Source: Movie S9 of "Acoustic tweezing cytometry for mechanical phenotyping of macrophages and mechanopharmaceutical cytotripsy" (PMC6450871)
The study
The authors use ultrasound pulses, with or without lipid microbubbles bound to integrins on the cell surface, to exert forces on cultured mouse peritoneal macrophages. They compare untreated cells with cells given the drug clofazimine, either in soluble form or as ingested crystal-like drug inclusions, and test how the cells respond.

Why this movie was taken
It belongs to a set of movies using the stronger, longer, repeated pulses, covering control, soluble-drug and crystal-loaded macrophages, each with and without an attached microbubble. This one shows a macrophage incubated overnight with 5 µM soluble clofazimine, with no microbubble attached. Single bright-field panel, no fluorescent marker. The protocol is 10 pulses of 500 ms at 1 per second, 0.07 MPa, 1.25 MHz. The label above the image gives the time and whether ultrasound (US) is on or off; the clock runs from -1 s to 9.8 s, with 109 frames, so about 0.1 s apart. Scale bar 10 µm.

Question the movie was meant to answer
Does the cell's shape, position or interior change during or after the ultrasound pulses, and if so, when?

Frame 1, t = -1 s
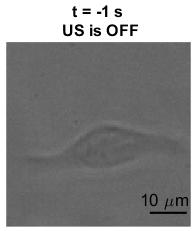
This peritoneal macrophage is adherent and at rest before any pulse. It is stretched into a spindle, with a thick body about 16 µm long and 11 µm wide that probably houses the nucleus. Two unequal processes leave opposite ends: a slender one only about 2 µm across, and a broader one about 5 µm across that runs to the edge of the field. The visible span is more than 40 µm and the cell may extend beyond it. In macrophages generally, integrins anchor such processes to the substrate, while cortical actin and myosin carry tension between the anchors; that balance, with membrane and cytoplasm, sets the cell's shape and its resistance to force. The tapered outline suggests a cell under tension between its two ends, though the adhesions themselves are not visible.

The body has a mottled interior, probably vesicles and other organelles, with no obvious large crystal-like inclusion, as expected after overnight soluble clofazimine. Clofazimine is known from other work to accumulate in acidic lysosomes (PMC5811454) and to disturb mitochondrial membrane potential (PMC3469554), but this unlabelled image cannot show where it is here.

No microbubble sits on the cell, so nothing will concentrate acoustic force on its integrins. The pulses can act only through weaker radiation force and fluid streaming. The experiment therefore asks whether ultrasound alone makes a drug-treated macrophage retract, shift or reorganise inside; this smooth, intact outline is the baseline.

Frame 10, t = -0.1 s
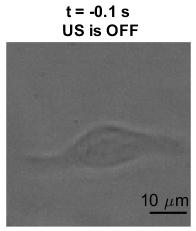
The macrophage keeps its place through the last second before the first pulse: its body and both tapered processes stay where they were, with no ruffling, blebbing or retraction. This is what a cell in mechanical balance should look like on this timescale. In macrophages generally, actin-driven protrusion and adhesion turnover take tens of seconds to minutes, so a second of stillness does not mean the cortex is inactive, only that tension and anchorage are matched for now.

The match may not be perfect. The upper margin of the body edges inward by roughly 0.03 µm over this second, far too little to see by eye and equally explained by a slight drift of focus. It happens with ultrasound off, so a slow inward drift of this kind need not be a response to the pulses.

The mottling inside the body varies in contrast no more than the bare dish does, so it is no evidence of organelle transport. The value of this interval is as a control: an abrupt displacement that starts with the pulses and repeats once per second could be attributed to ultrasound, whereas a slow continuous drift could not.

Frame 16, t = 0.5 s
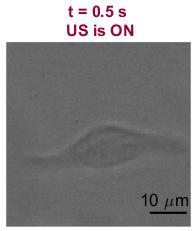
The macrophage takes the first 500 ms pulse without visibly deforming. From onset to the end of the pulse its body stays in place and both processes keep their length and line, with no jump when the ultrasound comes on and no progressive creep while it stays on. The outline remains smooth, without a bleb or retracting edge, and the mottled interior shows no displacement beyond frame-to-frame contrast flicker.

An elastic cell would be expected to yield within a frame or two of a sufficient force, so the load reaching this one is probably too small for its cortex and adhesions to give way by a resolvable amount. That fits the absence of a bubble pulling on integrins. Motion along the viewing axis, or below the image resolution, cannot be excluded.

This speaks only to the immediate mechanical response. Active actomyosin contraction, known in other cells to follow force over seconds to minutes, could still come later.

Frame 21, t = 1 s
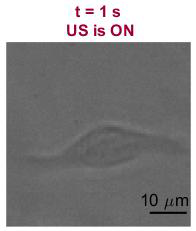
The macrophage shows no recoil when the first pulse ends and no jolt as the second begins. Through the 0.4 s or so of rest, its body and both processes keep the position and outline they had under ultrasound, and the changing contrast of the mottled interior is no greater than the flicker seen before any pulse.

This release tests the cell differently from the onset. Had the pulse stretched the cortex or strained the adhesions, the stored elastic energy should have drawn the cell back within a few frames, while viscous flow or a slipped adhesion would have left a lasting offset. Neither is visible, which strengthens the earlier reading that, without a bubble, too little force reaches the cell to deform it resolvably. It does not show that clofazimine has stiffened the cell, since an untreated macrophage might look the same under so small a load.

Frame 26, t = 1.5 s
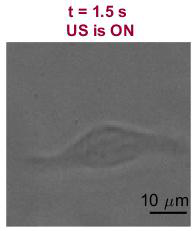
The macrophage meets the second pulse as it met the first. Throughout this half second of ultrasound its body and both tapered processes keep their position and outline, and no bleb forms or edge retracts. The mottled interior changes in contrast only as much as it flickers between neighbouring frames.

The repeat adds a test for a cumulative effect. If the first pulse had weakened adhesions or fluidised the actin network, as brief stretch is known to do in some other cells, the second could have moved the cell further. No such movement is visible, so two pulses leave no resolvable mechanical memory in the cell's shape. A signalling response, such as calcium entry through force-sensitive channels, would be invisible without a reporter. Any contraction it triggered would probably need longer than the 1.5 s since the first pulse began, so a delayed response remains open.

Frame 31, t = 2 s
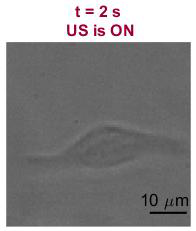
The macrophage passes through the second rest period and into the third pulse without a resolvable change in shape. Its body stays in place between the two processes, neither process shortens, and no edge pulls back when ultrasound stops at 1.6 s or returns at 2 s. Cortex and adhesions therefore show no recoil or slip tied to the first two pulses.

The mottled interior keeps its pattern. Its granules stand out a little more at 1.9 s and a little less at 2 s, a change no larger than the variation before any pulse, and with no granule moving along a path. The granule pattern averaged over this second matches that of the second before as closely as image noise allows, so the organelles, like the outline, appear to be held in place. The weak-load reading stands, and a slower contractile response remains untested.

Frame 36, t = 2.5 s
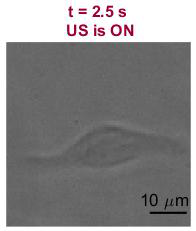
The macrophage carries the third pulse as it did the first two: from 2 to 2.5 s its body and both processes hold their position and outline, and no edge ruffles, blebs or retracts. Cortex and adhesions still show no creep under sustained ultrasound.

The interior gives the same answer. The mottling is weakest around 2.2 s and strongest at 2.5 s, with no granule travelling, and contrast of this size also comes and goes on the bare dish. A cytoplasm being pushed or stirred by the pulse should have displaced its granules as well as changed their contrast, and it does not, so this is probably flicker rather than a response to ultrasound.

Three pulses have thus produced no mechanical effect that follows the pulse. The cell is only 2.5 s past first onset, still early for force-triggered actomyosin contraction to show.

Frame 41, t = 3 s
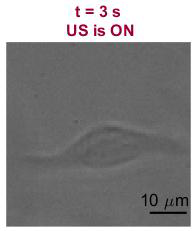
The macrophage does not visibly change shape or position through the third rest period and the onset of the fourth pulse at 3 s. Its body and both tapered processes stay in place, with no recoil after ultrasound stops and no jolt when it returns, in keeping with the weak-load reading.

The body's lower margin, where a rounding cell should pull inward, keeps its line through the whole rest. Its contrast wavers from frame to frame without a consistent order, as it did before any pulse, which is better explained by flicker than by the cell rounding up; rounding should progress and draw the processes in.

Taken with the first seconds, the body's apparent width may have begun to fall, by a few tenths of one percent, but too gradually to see or to tie to any pulse. No contraction is visible 3 s after first onset, though a slower response remains possible.

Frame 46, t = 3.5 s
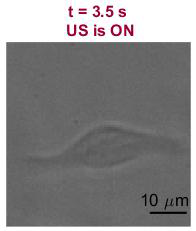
The macrophage bears the fourth pulse without visibly yielding. From 3 to 3.5 s its body stays in place relative to the specks on the dish, both processes keep their length, and no bleb or retracting edge appears. Cortex and adhesions are probably still loaded well below the point of flow or slip.

The body's lower margin, where a rounding cell should pull inward, loses some contrast at 3.2 s and regains it by 3.3 s without a sudden move, which supports flicker over a twitch of contraction. Behind this flicker the body looks about 0.6% narrower than before the first pulse, some 0.06 µm, with no jump when this pulse begins. A cell yielding to the pulse should narrow while the pulse is on and pause or recover when it stops, so this is more likely slow focus drift or a slow change of the cell's own than creep under load.

The dark granules inside trace no path. A slower contractile response remains possible 3.5 s after first onset.

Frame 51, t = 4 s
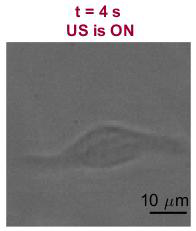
The macrophage neither recoils when the fourth pulse ends nor jolts when the fifth begins at 4 s. Its body stays in place relative to the specks on the dish, and both tapered processes keep their course, so release and reloading leave no mark on cortex or adhesions that can be tied to the pulse.

The thicker process varies a little in contrast between frames but neither end of it shifts, and the body's mottling stays as distinct as before through the rest. A retracting process would shorten steadily and pull on the body, and the body does not shift, so there is no sign of adhesion release or cytoplasmic flow.

The cell is now 4 s past first onset with no visible contraction. That makes a fast force-triggered response less likely, but leaves open a slower one, or signalling that does not change shape.

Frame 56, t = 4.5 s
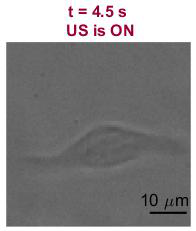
The macrophage goes through the fifth pulse without visibly deforming, which completes half the protocol. From 4 to 4.5 s its body keeps its position relative to the nearest speck on the dish, both processes stay extended, and the outline shows no bleb or retraction. Its anchorage and cortical tension probably still balance whatever small load arrives. The body's apparent width is down by not quite 1% since before the first pulse, about 0.1 µm, reached gradually and without a step at any onset, so the pulses are an unlikely trigger.

Inside the body, near the end facing the thinner process, a short dark streak stands out at 4.2 s and breaks into fainter spots by 4.3 s. It lies where a small cluster of granules, probably vesicles, has been present since before the first pulse. An organelle pushed by streaming or carried by a motor should reappear displaced, and these do not, so contrast flicker explains the streak better than cytoplasmic movement. Slower contraction and shape-neutral signalling remain untested.

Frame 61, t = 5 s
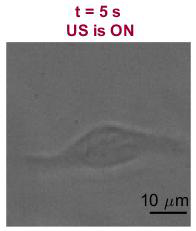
The macrophage stays mechanically balanced through the fifth rest period and the onset of the sixth pulse at 5 s. Its body keeps its distance from the nearest speck on the dish, and neither process shortens. With no recoil after five complete pulses and no jolt on reloading, its cortex and adhesions show no stored strain that the pulses put there.

At 5 s the thicker process looks fainter along its length, while the thinner one keeps its usual contrast. If cytoplasm were being squeezed from one arm to the other, the body between them should change outline and the arms should change width together, yet they do not. Contrast flicker is the likelier cause, although a small change in height cannot be ruled out from one frame.

Five seconds after first onset, there is still no visible contraction. The movie cannot tell whether the cell has failed to sense the ultrasound or has sensed it without changing shape.

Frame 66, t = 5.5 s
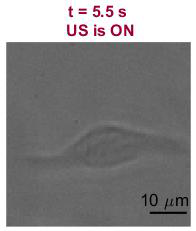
The macrophage carries the sixth pulse without visibly deforming. From 5 to 5.5 s its body keeps its distance from the nearest speck on the dish, both processes stay extended, and no bleb or retracting edge forms. The slight narrowing of the body, now about 1% since before the first pulse, does not quicken detectably while ultrasound is on, so it is not behaving like creep of a loaded cortex.

The thicker process, fainter in the single frame at 5 s, is back to its usual contrast at 5.1 s and stays so, while the thinner one keeps its line. Cytoplasm pushed out of an arm should not return under the same sustained load, which argues against flow between the arms. Small rounded granules, probably vesicles, stand out in the body at 5.2 s and soften by 5.3 s without tracing a path, so they give no evidence of transport or streaming inside the cell.

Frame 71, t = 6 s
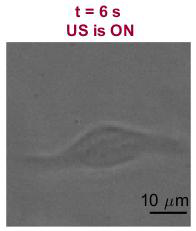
The macrophage stays in mechanical balance through the sixth rest period and the return of ultrasound at 6 s. Its body keeps its distance from the nearest speck on the dish, both processes stay extended, and no edge recoils on release or jolts on reloading. Six load-and-release cycles have therefore left no step in shape that follows the pulse.

The body's lower margin, toward the thicker process, darkens at 5.7 s, softens by 5.8 s and is darker again at 6 s, without a matching jump inward. A twitch of cortical contraction there should draw the margin in and hold it for longer than 0.1 s, so contrast flicker remains the better explanation. The granules inside likewise sharpen and fade without tracing a path.

The cell shows no visible contraction 6 s after first onset. Slower remodelling, or signalling that leaves shape unchanged, is still untested.

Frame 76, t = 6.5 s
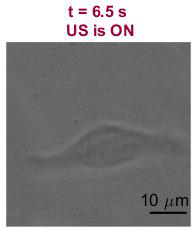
The macrophage bears the seventh pulse without visibly yielding. From 6 to 6.5 s its body keeps its distance from the nearest speck on the dish, both processes stay extended, and no bleb or retracting edge forms. Nothing in its outline follows the pulse, so the weak-load reading of its cortex and adhesions stands; the body's slow apparent narrowing goes on without a break as this pulse begins.

Inside the body, the rounded end of the mottled region facing the thinner process shows more clearly at 6.4 to 6.5 s, possibly the edge of the nucleus or of the organelle-rich cytoplasm around it. It sharpens without shifting along the cell, whereas a nucleus pushed by streaming or pulled by the cytoskeleton should move relative to the outer margin. Contrast flicker, with a gradual sharpening of the image of this end, is the likelier cause. There is still no visible contraction 6.5 s after first onset.

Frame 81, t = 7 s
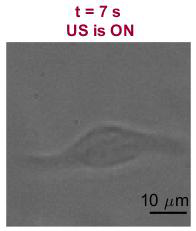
The macrophage stays in mechanical balance through the seventh rest period and the onset of the eighth pulse at 7 s. Its body keeps its distance from the nearest speck on the dish, both processes stay extended, and there is no recoil on release or jolt on reloading. Seven load-and-release cycles have left no change in cortex or adhesions that follows the pulses.

The rounded end of the mottled region, possibly the edge of the nucleus or its surrounding organelles, remains distinct through the rest and lies in the same place along the body at 6.8 s and at 7 s. An interior displaced by the pulse should have slid back once ultrasound stopped. It does not, which suggests that the interior, like the outline, is not carried along by the pulse. Seven seconds after first onset there is no visible contraction; a slower or shape-neutral response remains untested.

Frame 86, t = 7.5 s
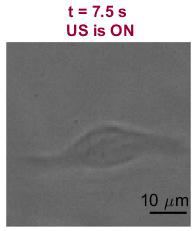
The macrophage carries the eighth pulse without visibly deforming. From 7 to 7.5 s its body keeps its distance from the nearest speck on the dish, both processes stay extended, and no bleb or retracting edge forms. This is expected if the small load reaching the cell without a bubble stays below what its cortex and adhesions can hold. The body now appears a little over 1% narrower than before the first pulse, but the change has been gradual and pays no heed to the pulses.

The thinner process is the most useful place to look, because a slender arm should show slack or slippage early. Its outline is crisp at 7 s and softer by 7.5 s, but it is no narrower, and its line and its junction with the body stay in place. If its adhesion had let go, the arm should have shortened and the junction thickened as membrane and cytoplasm were drawn in. Neither is seen, so contrast flicker is the likelier cause. The cell shows no visible contraction 7.5 s after first onset.

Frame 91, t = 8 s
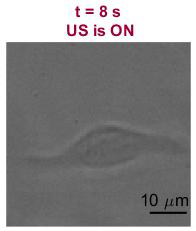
The macrophage stays in mechanical balance through the eighth rest period and the onset of the ninth pulse at 8 s. Its body keeps its distance from the nearest speck on the dish, both processes stay extended, and there is no recoil on release or jolt on reloading. Eight load-and-release cycles have left no change in cortex or adhesions that follows the pulses.

The thinner process, soft at 7.5 s, is crisper from 7.6 to 7.8 s and soft again by 7.9 to 8 s, always with the same course and the same junction with the body. An arm whose adhesion had slipped would not be expected to regain its former line within 0.1 s, and an elastic recovery on release should have moved the junction. The change back began before ultrasound returned, so neither the pulse nor its release accounts for it, and flicker remains the better reading.

Eight seconds after first onset there is no visible contraction, but slower remodelling or shape-neutral signalling remains untested.

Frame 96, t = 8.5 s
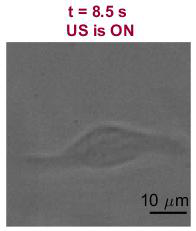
The macrophage carries the ninth pulse without visibly deforming. From 8 to 8.5 s its body keeps its distance from the nearest speck on the dish, both processes stay extended, and no bleb or retracting edge forms. Cortex and adhesions show no sign of fatigue under repetition: a ninth load moves the cell no more than the first did, and the body's slow apparent narrowing has not accelerated.

The rounded end of the mottled region, possibly the edge of the nucleus or its surrounding organelles, is clear for most of the pulse and a little weaker at 8.5 s, while small granules stand out behind it. An interior pushed along the cell should have shifted that edge before losing it, and no shift is seen, so contrast flicker is again the likelier cause. There is no visible contraction 8.5 s after first onset. Slower or shape-neutral responses remain untested.

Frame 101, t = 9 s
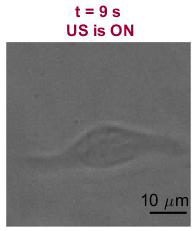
The macrophage stays in mechanical balance through the ninth rest period and the onset of the tenth and last pulse at 9 s. Its body keeps its distance from the nearest speck on the dish, both processes stay extended, and there is no recoil on release or jolt on reloading. Nine load-and-release cycles have left no change in cortex or adhesions that follows the pulses.

The rounded end of the mottled region, possibly the edge of the nucleus or its surrounding organelles, was weaker at 8.5 s but is clear again at 8.7 s and still visible at 9 s, in the same place along the body. Organelles that had dispersed would be unlikely to reassemble along the same line in 0.2 s, so this supports flicker over internal rearrangement.

The cell shows no visible contraction 9 s after first onset. With under a second of recording left, a response developing over tens of seconds will remain untested.

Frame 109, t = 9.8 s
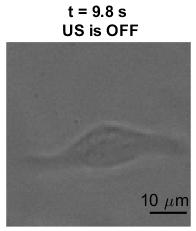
The macrophage ends the protocol close to the mechanical balance it began with. Through the tenth pulse, and about 0.3 s after its end, the body keeps its distance from the nearest speck on the dish, both processes stay extended, and no bleb, retraction or recoil appears. Averaged over all ten pulses, the body sits in the same place with ultrasound on and off to within about 0.02 µm, and its width agrees to about 0.1%.

What has changed is slow. Since before the first pulse the body has narrowed by about 1.6%, near 0.17 µm, with both margins moving in and sharpening at a nearly constant rate through pulses and rests. A slight focus drift or a gradual change in cell height or tension could do this; ultrasound is an unlikely trigger.

The granules keep the arrangement they had at the start, so there is no evidence of organelle transport. For this cell, then, ultrasound without a bubble produced no movement locked to the pulses. The load was probably too small, but this movie alone cannot separate a weak force from a stiff cell or isolate clofazimine's effect. Contraction over tens of seconds, or signalling without shape change, remains untested.

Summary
An adherent macrophage holds its shape by balancing cortical actomyosin tension against integrin anchorage to the dish; how far it yields to a force depends on that balance and on the size of the load. This clofazimine-treated cell began as a spindle, its body drawn between a slender and a broader process. Through ten pulses of about 0.5 s, starting each second from 0 to 9 s, the body kept its distance from a nearby speck on the dish and neither process visibly shortened. The cell showed no jump at onset, no recoil on release, and no bleb or ruffle. One slow change ran underneath: the body's apparent width fell by about 1.6% (near 0.17 µm), almost linearly, through pulses and rests alike. The granules kept their arrangement. Without a bubble pulling on integrins, the load was probably too small to strain cortex or adhesions; in stem cells, similar ultrasound is described as having negligible effect on cell parts other than bound bubbles (PMC10590420).

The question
The macrophage did not change shape or position in step with the pulses, so there is no response time to report. Averaged over all pulses, its position with ultrasound on and off agrees to about 0.02 µm and its width to about 0.1%. The interior answer is also clear at this resolution: the granule pattern in the last second matches the first closely, and frame-to-frame changes in mottling are no larger than those of the bare dish. The slow narrowing does not step or pause with ultrasound, and the upper margin was already moving in before the first pulse. Its edges also gain contrast, so focus drift could explain it; a true slow narrowing or height change cannot be excluded. The recording ends about 0.3 s after the last pulse, so slower contraction remains untested. One cell cannot show whether clofazimine mattered.

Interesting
First, the macrophage is markedly elongated. Elongation has been linked to M2-like or mixed M1/M2 states in other work (PMC4509762), but the untreated, bubble-free macrophage in the companion movie S7 is a similar spindle. A drug effect is therefore not needed to explain it. Compare aspect ratios with and without clofazimine, and stain for arginase-1 and iNOS.

Second, the granules barely move in nearly 11 s; the clearest stays within about 0.1 µm. Phagosomes in macrophages average 30–40 nm per second over half a minute (PMC5719076), or about 0.3–0.4 µm here, so this stillness is modest and may reflect anchorage, pauses or slowed transport. The cause is a guess. Track labelled lysosomes for minutes and measure ATP in treated and untreated cells.

Third, the slow narrowing is about ten times faster here than in the S7 cell under the same pulses. It could be focus, or a slow change in tension or height particular to this cell; confidence is low. Record for several minutes with no ultrasound, holding focus, in treated and untreated cells. By contrast, the bubble in S10, on a cell given soluble drug, shifts by roughly 0.8 µm and shrinks under the same protocol, which shows how much more force a bubble gathers.

